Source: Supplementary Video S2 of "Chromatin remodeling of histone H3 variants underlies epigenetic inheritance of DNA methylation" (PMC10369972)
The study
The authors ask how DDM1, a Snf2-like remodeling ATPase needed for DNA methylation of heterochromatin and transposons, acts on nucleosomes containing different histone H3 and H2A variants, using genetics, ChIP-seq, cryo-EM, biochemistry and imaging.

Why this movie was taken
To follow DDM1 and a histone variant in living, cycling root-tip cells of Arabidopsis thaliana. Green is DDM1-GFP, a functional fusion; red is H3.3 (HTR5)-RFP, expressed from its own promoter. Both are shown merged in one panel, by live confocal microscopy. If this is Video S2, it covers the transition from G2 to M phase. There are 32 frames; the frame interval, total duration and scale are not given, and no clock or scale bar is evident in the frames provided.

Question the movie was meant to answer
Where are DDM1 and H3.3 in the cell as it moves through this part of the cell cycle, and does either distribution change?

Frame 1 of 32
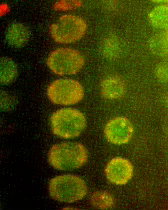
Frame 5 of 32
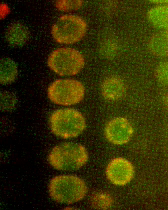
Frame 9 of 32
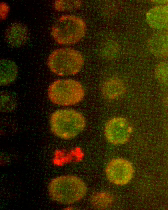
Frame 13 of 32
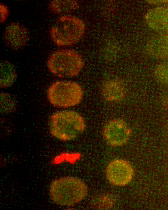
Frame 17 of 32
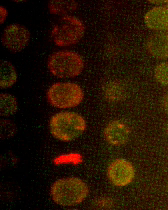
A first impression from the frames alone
DDM1 empties from the nucleus before the chromosomes compact. Seen: DDM1-GFP is already reduced in frame 7 and near background in frame 8, while H3.3 chromatin still covers most of the old nuclear area; the compact lobed mass appears only in frame 9. DDM1 is lost from the H3.3-poor pocket as well as from the chromatin, and neighbouring nuclei keep theirs. Inference: loss of nuclear containment or a mitotic modification, rather than exclusion by dense chromatin, starts the exit. A faint cytoplasmic haze around frame 8 supports dispersal of at least part of the pool.

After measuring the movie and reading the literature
DDM1 leaves the nucleus just before chromosomes compact
In the one Arabidopsis root cell filmed entering mitosis, the chromatin remodeler DDM1 drained from the whole nucleus within about two frames, roughly one frame before the chromosomes pulled together, most simply because the nuclear boundary had become leaky, which was not tested.

The decisive tests, an envelope marker and an inert nuclear reporter, cannot be run on these movies, and only one cell enters mitosis. What follows concerns 1 of 1 entry; its cause is untested.

In that cell, DDM1-GFP falls from 0.96 of its neighbours' level in frame 6 to 0.65 in frame 7 and 0.18 in frame 8. Five of five other measured nuclei change by 0 to -13% on each of those two steps, H3.3 is retained, and drift is under a pixel. The disappearance is real.

The ordering holds with qualifications. In frame 8, H3.3 still covers 85% of the old outline; in frame 9 it covers 64%. DDM1 reaches half-loss at frame 7.2, most H3.3 measures at 8.2-8.7. A noisier area measure shrinks the lead, and one of three bootstrap intervals includes zero. Chromatin is already uneven by frame 4. DDM1 leaves before the rapid collapse, not before condensation begins.

The most informative feature is that the H3.3-poor pocket empties too. Its DDM1 exceeds what H3.3-like blur would give, and this excess vanishes with the rest; the H3.3-independent part falls from 42.5 to 2.0 while both neighbours keep theirs. Dense chromatin is thus an unlikely initiator, and unbinding alone would not empty an intact nucleus. All six flank patches brighten, beyond 104 patches elsewhere. Against this, the gaps above and below the nucleus dim, perhaps because nuclear blur is gone, and the in-plane total falls, as dilution or degradation would both give. A leaky envelope is the simplest reading: plant envelope breakdown comes in late prophase, and the source finds DDM1 nucleoplasmic and partly soluble. Export, degradation or a mitotic modification acting with leakage remain possible.

Video S1 has no mitotic entry. Its two mitotic cells are DDM1-poor and regain GFP well after anaphase; its cytoplasm does not separate dispersal from degradation.

The source already says DDM1 dissociates upon mitosis and suggests modified histone residues prevent binding. Figures 1, 6 and 7 and supplement pages 1 and 7 show no mitotic timing, and the Cell version reads the same. In chicken cells, mixing across the envelope before visible condensation, then a sharp drop of most chromatin proteins at breakdown, is established. What is left as new is this order for DDM1 in one plant cell. Its use is as a caution: 'eviction' here may largely be loss of the compartment.

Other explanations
1. Mitotic modification breaks DDM1-nucleosome binding (the paper suggests H3K79/T80). About 15% as sole driver; likely a partner of leakage. For: timing; a bound part must also be released. Against: unbinding alone would keep DDM1 inside an intact nucleus, but the H3.3-independent part goes from 42.5 to 2.0.
2. Active nuclear export before breakdown. About 8%. For: flank rise and timing. Against: completed within two frames; no specific support. Not excluded without an envelope marker.
3. Degradation as main cause. About 7%. For: in-plane sum 0.94 to 0.54, gaps dim. Against: flanks rise; out-of-plane dilution predicts a fall in sum; GFP returns in S1. Partial degradation is open.
4. Exclusion by dense chromatin as initiator. About 3%. For: compaction had begun. Against: DDM1 is nearly gone at 85% H3.3 coverage, including the H3.3-independent part.
5. Focus shift, bleaching or codec artefact. Under 2%. Against: red retained, neighbours spared, drift under 1 px, and loss in frame 7 precedes the saturated red.

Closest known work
Nearest: PMC10369972 (opened; source) and PMC10529913 (opened; Cell version). Same: DDM1 is lost from chromatin on entering mitosis. Left as new: the order against H3.3 compaction and joint loss of the H3.3-independent part, in one cell.

Nearest for the sequence: PMC8823707 (passages opened; chicken DT40). Same: 3xGFP-NLS leaks before complete envelope breakdown, mixing precedes visible condensation, most interphase chromatin proteins stay until breakdown and then drop sharply. Differs: vertebrate cells; my search for HELLS in it returned no passage.

PMC6527396 (passages opened; plant envelope review). Same: open mitosis, breakdown in late prophase. Differs: nothing on DDM1 in the passages read.

PMC4700127 (passages opened; EB1c-GFP in Arabidopsis root). Same: a nuclear protein relocates at prophase. Differs: goes to the spindle; authors consider this possibly independent of envelope breakdown.

PMC12112423 (passages opened; DDM1 review): no mitotic localisation in the passages read.

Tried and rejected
- 50%-of-peak H3.3 area as the compaction clock: noisy before entry, lead 0.2-0.9 frame.
- A second mitotic entry: none seen in either movie.
- S1 cytoplasm as a test of dispersal against degradation: right flank over interphase neighbour 1.09-1.22 through frame 20, 1.06-1.20 after re-entry; left flank confounded by a neighbouring nucleus. Inconclusive.
- S1 green on chromosomes at up to 1.2 times the ring: residual DDM1 cannot be separated from red-to-green leakage or codec mixing.
- Haze in the gaps above and below the nucleus: not seen; they dim by 11-14.
- Bootstrap intervals are wide because each frame is resampled independently; one includes zero.
- Searches for a plant remodeler or inert nuclear reporter timed against condensation found nothing closer.

